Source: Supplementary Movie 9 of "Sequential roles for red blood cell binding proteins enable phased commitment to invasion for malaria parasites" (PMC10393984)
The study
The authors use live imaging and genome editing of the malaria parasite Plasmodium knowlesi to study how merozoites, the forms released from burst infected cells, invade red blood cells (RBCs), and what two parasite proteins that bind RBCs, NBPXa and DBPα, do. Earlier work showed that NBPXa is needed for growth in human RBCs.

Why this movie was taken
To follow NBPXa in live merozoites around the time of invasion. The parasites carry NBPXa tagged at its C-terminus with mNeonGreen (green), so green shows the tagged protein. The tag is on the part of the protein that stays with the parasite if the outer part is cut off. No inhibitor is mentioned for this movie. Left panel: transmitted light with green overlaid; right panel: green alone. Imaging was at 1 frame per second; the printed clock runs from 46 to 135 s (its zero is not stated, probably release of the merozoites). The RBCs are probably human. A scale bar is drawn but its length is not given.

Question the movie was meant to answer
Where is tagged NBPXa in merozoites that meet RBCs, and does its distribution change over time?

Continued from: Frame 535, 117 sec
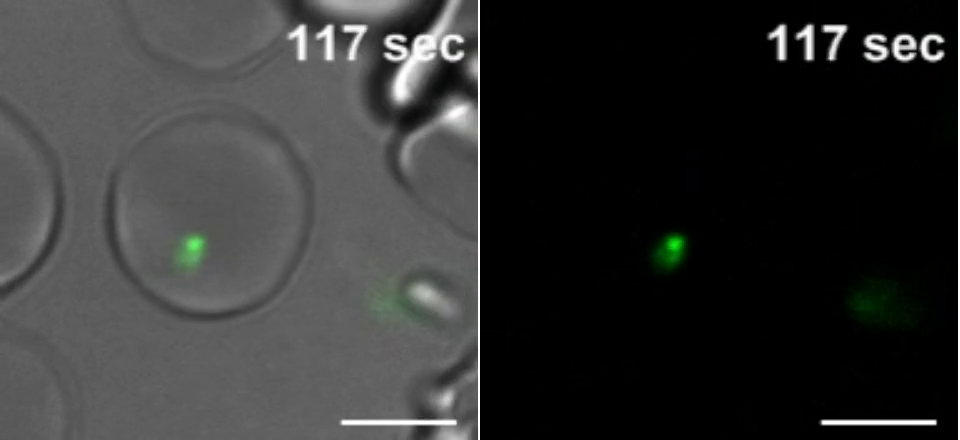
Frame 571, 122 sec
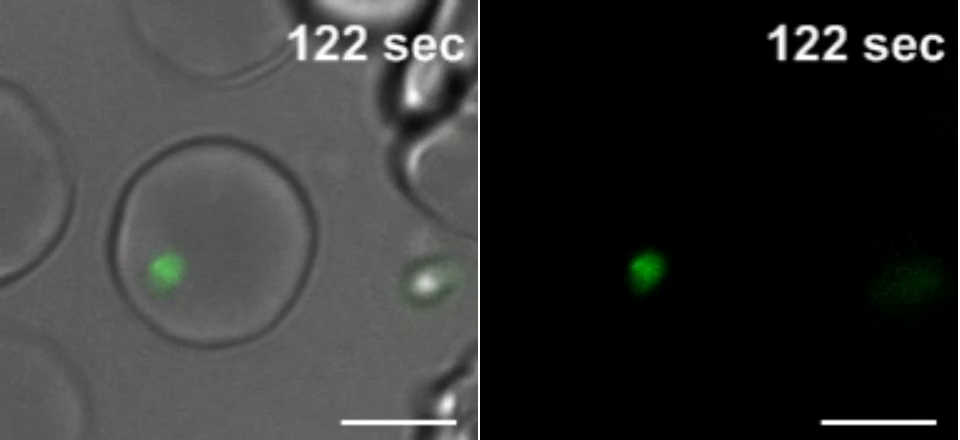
The merozoite in the central RBC now shifts its position and shape: it stops sliding inward and moves back toward the margin by about 0.15 of an RBC diameter, mostly between 119 and 121 s, while its NBPXa-labelled profile changes from elongated to nearly round. The RBC stays smooth. A newly internalised parasite turning or rounding up would fit, as would one tilting end-on at the surface. The reversal weakens my reading at 109 to 117 s of steady inward entry, and no junction or vacuole shows which side of the membrane it occupies.

NBPXa keeps its inward-facing focus to 120 s, with a second, weaker spot along the body at 118 to 119 s, then spreads across most of the round profile by 121 to 122 s. This could be redistribution over the parasite, but an end-on view or depth change could also do it, so persistence matters.

The merozoite between the RBCs regains a bright focus at 118 s, so its haze at 117 s was not loss. It swings round and dims again without RBC contact.

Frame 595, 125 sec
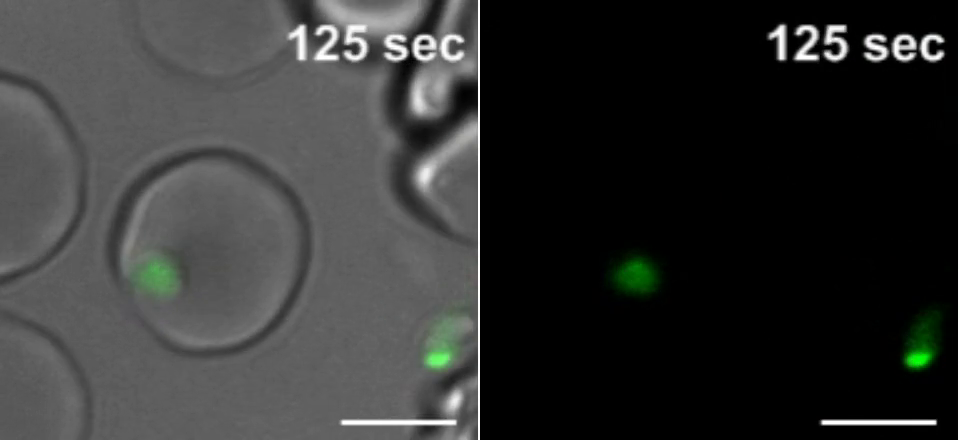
The merozoite in the central RBC has stopped travelling and now holds its site near the margin, so the backward shift at 119 to 121 s did not lead to detachment. Relative to the RBC it moves only a few hundredths of a cell diameter, and the RBC neither folds nor tugs. This fits a parasite that has just entered and is rounding up, but a quiet attachment over the cell would look the same. The RBC outline fades beside the parasite at 125 s, but other RBC edges change too, so this does not show an entry site.

NBPXa remains spread over the rounded profile. A small brighter spot survives at one edge at 123 to 124 s and is gone by 125 s, as the signal broadens. The merozoite's total signal is as high as when its focus was sharp during gliding, unlike the haze at 58 to 60 s or 70 to 72 s, when most of it was lost. That makes defocus an unlikely cause and redistribution from the apex more plausible, although an end-on parasite is not excluded.

The free merozoite regains a bright NBPXa focus at 124 s and swings it toward refractile material by 125 s, so its earlier haze was again reversible, without RBC entry.

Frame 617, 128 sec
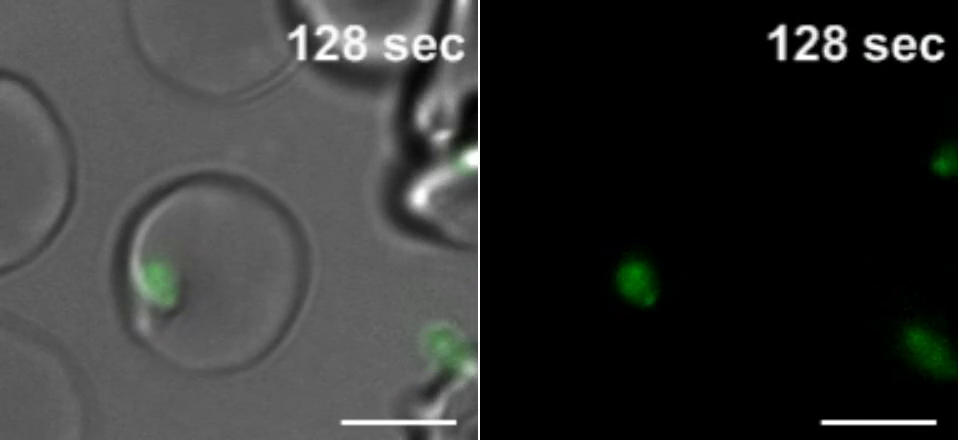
The merozoite in the central RBC stays put near the margin as a compact oval while the RBC begins to change shape around it, which fits a parasite in late entry or just internalised. From 126 s a dark edge defines the oval's inward side and the RBC's flank beside it thickens into a curved fold, with a small local crease by 128 s. The rest of the outline is still round but about 5% narrower than at 118 to 123 s, while a neighbouring RBC keeps its size. The membrane may be closing or puckering at the entry site, or the host cell may be starting the shape change that follows invasion. A surface indentation could look similar, and no vacuole is resolved.

NBPXa remains spread over the oval, with only a small spot at its inward end at 128 s. The spread has now lasted about seven seconds, including while the body edge is clear and the free merozoite keeps a bright focus to 127 s. This favours redistribution of the tagged portion over defocus, though tilt remains possible. The free merozoite's signal becomes diffuse at 128 s without RBC entry, as does that of another merozoite coming into view, so diffuse NBPXa alone does not mark invasion.

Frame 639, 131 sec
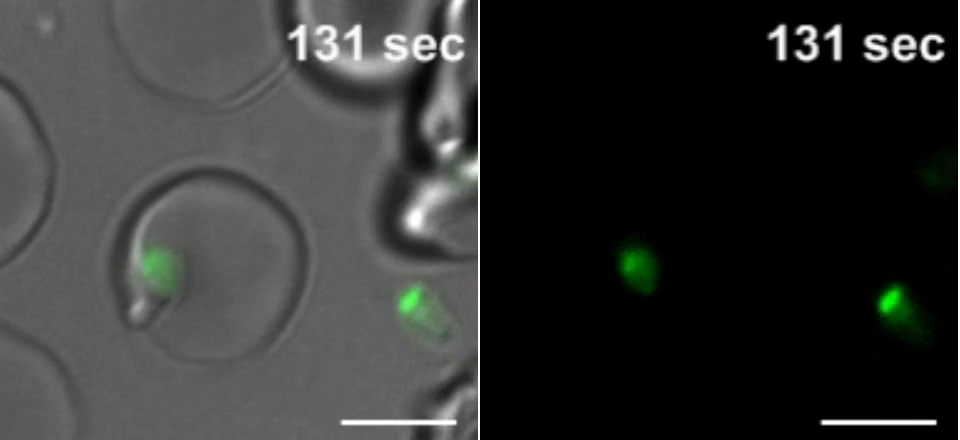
The RBC folds and contracts around the merozoite, which stays in place near the margin, and the small crease beside it becomes a distinct notch. Through 129 to 131 s the membrane there gathers into a refractile knob with a dark fold running inward, about a merozoite length from the centre of the NBPXa signal. The rest of the outline stays round but is now about 8% narrower than at 118 to 123 s. In an unlabelled invasion filmed in the same study, a similar curved fold and knob form beside the parasite soon after it sinks in. RBCs invaded by P. falciparum also change shape, usually within a minute of entry [PMC4344246]. This therefore looks like the start of the post-invasion response, perhaps centred where the entry site closed. A surface-attached parasite holding a fold could look similar, as no vacuole or sealed entry pore is resolved.

NBPXa still fills the oval but unevenly: the small inward spot lasts to about 130 s and is then gone, and a broad brighter patch lies toward the end away from the notch. Redistribution remains plausible, but incomplete. The free merozoite goes from diffuse signal to a sharp focus with a faint trailing body by 131 s, so its apical store persists without RBC entry.

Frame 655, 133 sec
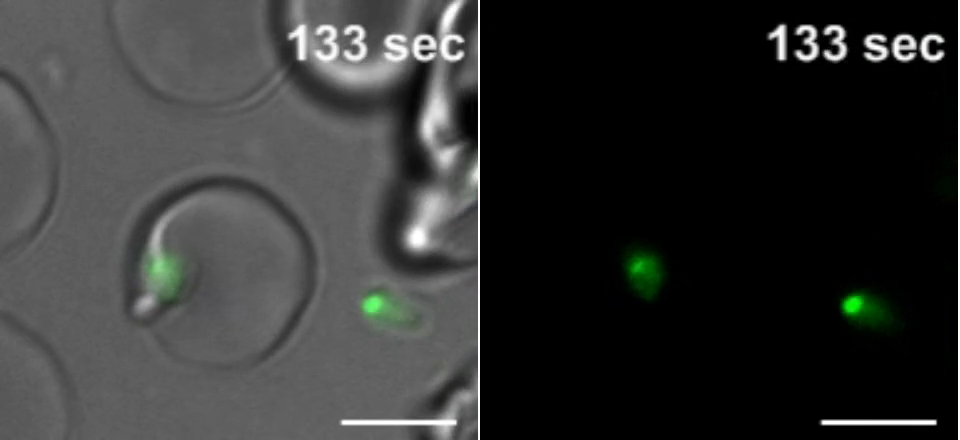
The merozoite stays fixed near the central RBC's margin while the membrane beside it tightens and the RBC keeps contracting. Measured against the RBC, which shifts slightly, the NBPXa-labelled oval barely moves, but the refractile knob becomes rounder and draws closer to it by about a fifth of their separation. The outline elsewhere is smooth and about 10% narrower than at 118 to 123 s. A contraction of the whole cell fits the start of post-invasion RBC shape change better than a purely local closing of the entry site, though both may be happening. Neither a sealed pore nor a vacuole is resolved, so a parasite holding a fold from outside remains possible.

NBPXa still fills most of the oval, now with a small brighter spot at the end away from the knob. Partial redistribution thus persists at about twelve seconds.

The free merozoite advances about 0.2 RBC diameter toward the central RBC, NBPXa-rich end leading. The RBC shifts the opposite way, which favours gliding over flow. Its NBPXa spreads along the body at 132 s and refocuses by 133 s, too brief and reversible to suggest release.

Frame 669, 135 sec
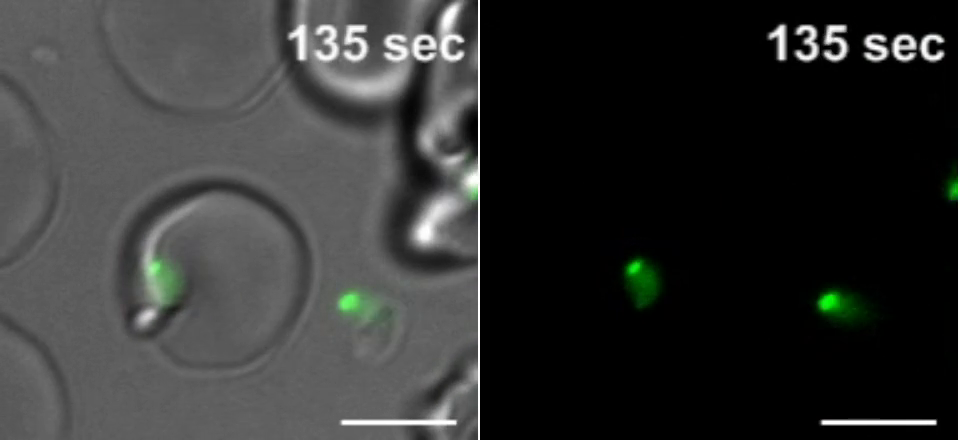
The merozoite keeps its site near the central RBC's margin as the cell contracts further, with its apical end probably pointing away from the puckered membrane. That is the polarity expected of a parasite that entered apex first and left the pucker behind it. Relative to the RBC, the parasite moves by only a few hundredths of a cell diameter. The knob and its dark fold persist but draw no closer, so the tightening at 133 s did not continue. The RBC's outline, however, is now about 14% narrower than at 118 to 123 s, as expected if membrane is being taken into the fold or the host cell is rounding up after invasion. With no vacuole or sealed pore resolved, a parasite holding a fold from outside remains possible.

NBPXa gathers from the small spot at 133 s into a distinct apical focus by 135 s, while signal still fills the body. Tilt therefore hid part of the apical pool. The focus nevertheless holds only about a quarter of the parasite's signal, against about two-fifths during gliding, and the total has not fallen. Some tagged protein has probably spread, while an apical pool clearly remains.

The free merozoite advances about 0.1 RBC diameter, focus leading, as its body swings sideways. Its NBPXa disperses and refocuses within two seconds, without RBC entry.

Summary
*P. knowlesi* merozoites test RBCs through reversible contacts before committing to one. Their actin-myosin motor probably drives gliding, and adhesins, by analogy with related parasites, link the motor to the RBC membrane. From 46 to 53 s three merozoites explored the central RBC, mostly with their NBPXa-rich end leading; two briefly dented it at 49 s, and two of the three left. The remaining one deformed the cell strongly from about 57 to 88 s in pulses that relaxed and returned, with a longer hold from 69 s. It then stopped gliding, and by 91 s it sat at one site near the margin while the RBC became smooth. This is the movie's clearest change in behaviour and fits a shift from adhesin-based pulling to commitment. Probable entry followed: the end-on parasite faded from view at the margin between 91 and about 108 s while its NBPXa end moved inward. It shifted back by 121 s, then travelled little. From about 126 s the RBC folded beside it, formed a knob and contracted, its outline narrowing by about 14% by 135 s. An unlabelled invasion filmed in the same study passes through the same stages: deformation, a still spot at the margin, then a fold and knob. No tight junction, vacuole or sealed pore is resolved, so successful invasion is very likely but not directly shown.

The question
Tagged NBPXa is concentrated at the leading, presumably apical, end of merozoites during contact and gliding, with faint signal along the body (46, 57 s), and it remains there through strong deformation. Its appearance changes repeatedly between focus and haze, but most changes reverse within seconds and also occur in free merozoites, so tilt and depth explain many of them. In the clearest hazes of the deforming parasite (58 to 60 s, 70 to 72 s) much of its signal is lost as well. The body-wide signal in the probable invader from 121 s is different: it lasts 14 s and the total stays at the gliding level, while the share in the brightest focus falls from about two-fifths to about a fifth, recovering to about a quarter at 135 s. Part of the tagged portion has therefore probably spread over the parasite around entry, with an apical pool remaining. Complete release or loss of the tagged portion is not supported. One cell cannot exclude a contribution from tilt, and the movie cannot show the fate of the untagged outer part.

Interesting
First, the merozoite deforms its RBC in pulses, with recoil between them. Adhesin bonds may slip or be shed and then be replaced by new secretion. I am confident of the pulses but not of their cause. Blocking NBPXa shedding, or conditionally deleting NBPXa or DBPα, and measuring pulse strength and duration would test this.

Second, an apical NBPXa pool remains at 135 s, after probable entry, beside the spread signal. Secretion may be incomplete, or tagged tails may stay apical after cleavage. I am fairly sure of the pool and moderately sure of the spread. Fast volumetric imaging with a RON junction marker and an RBC membrane dye, plus separate tags on the outer part and tail, would separate these options.

Third, the RBC contracts and forms a refractile knob at the end of the parasite opposite its apical focus (126 to 135 s). In *P. falciparum*, RBC shape change begins on average about half a minute after entry [PMC4344246]; here it starts about 20 s after the parasite faded from the margin. I am confident of the contraction, which a neighbouring RBC does not share, but not of its cause: membrane taken into the fold, or an ion and water response to invasion. Combined calcium, volume and membrane imaging, with and without calcium chelation, could distinguish them.

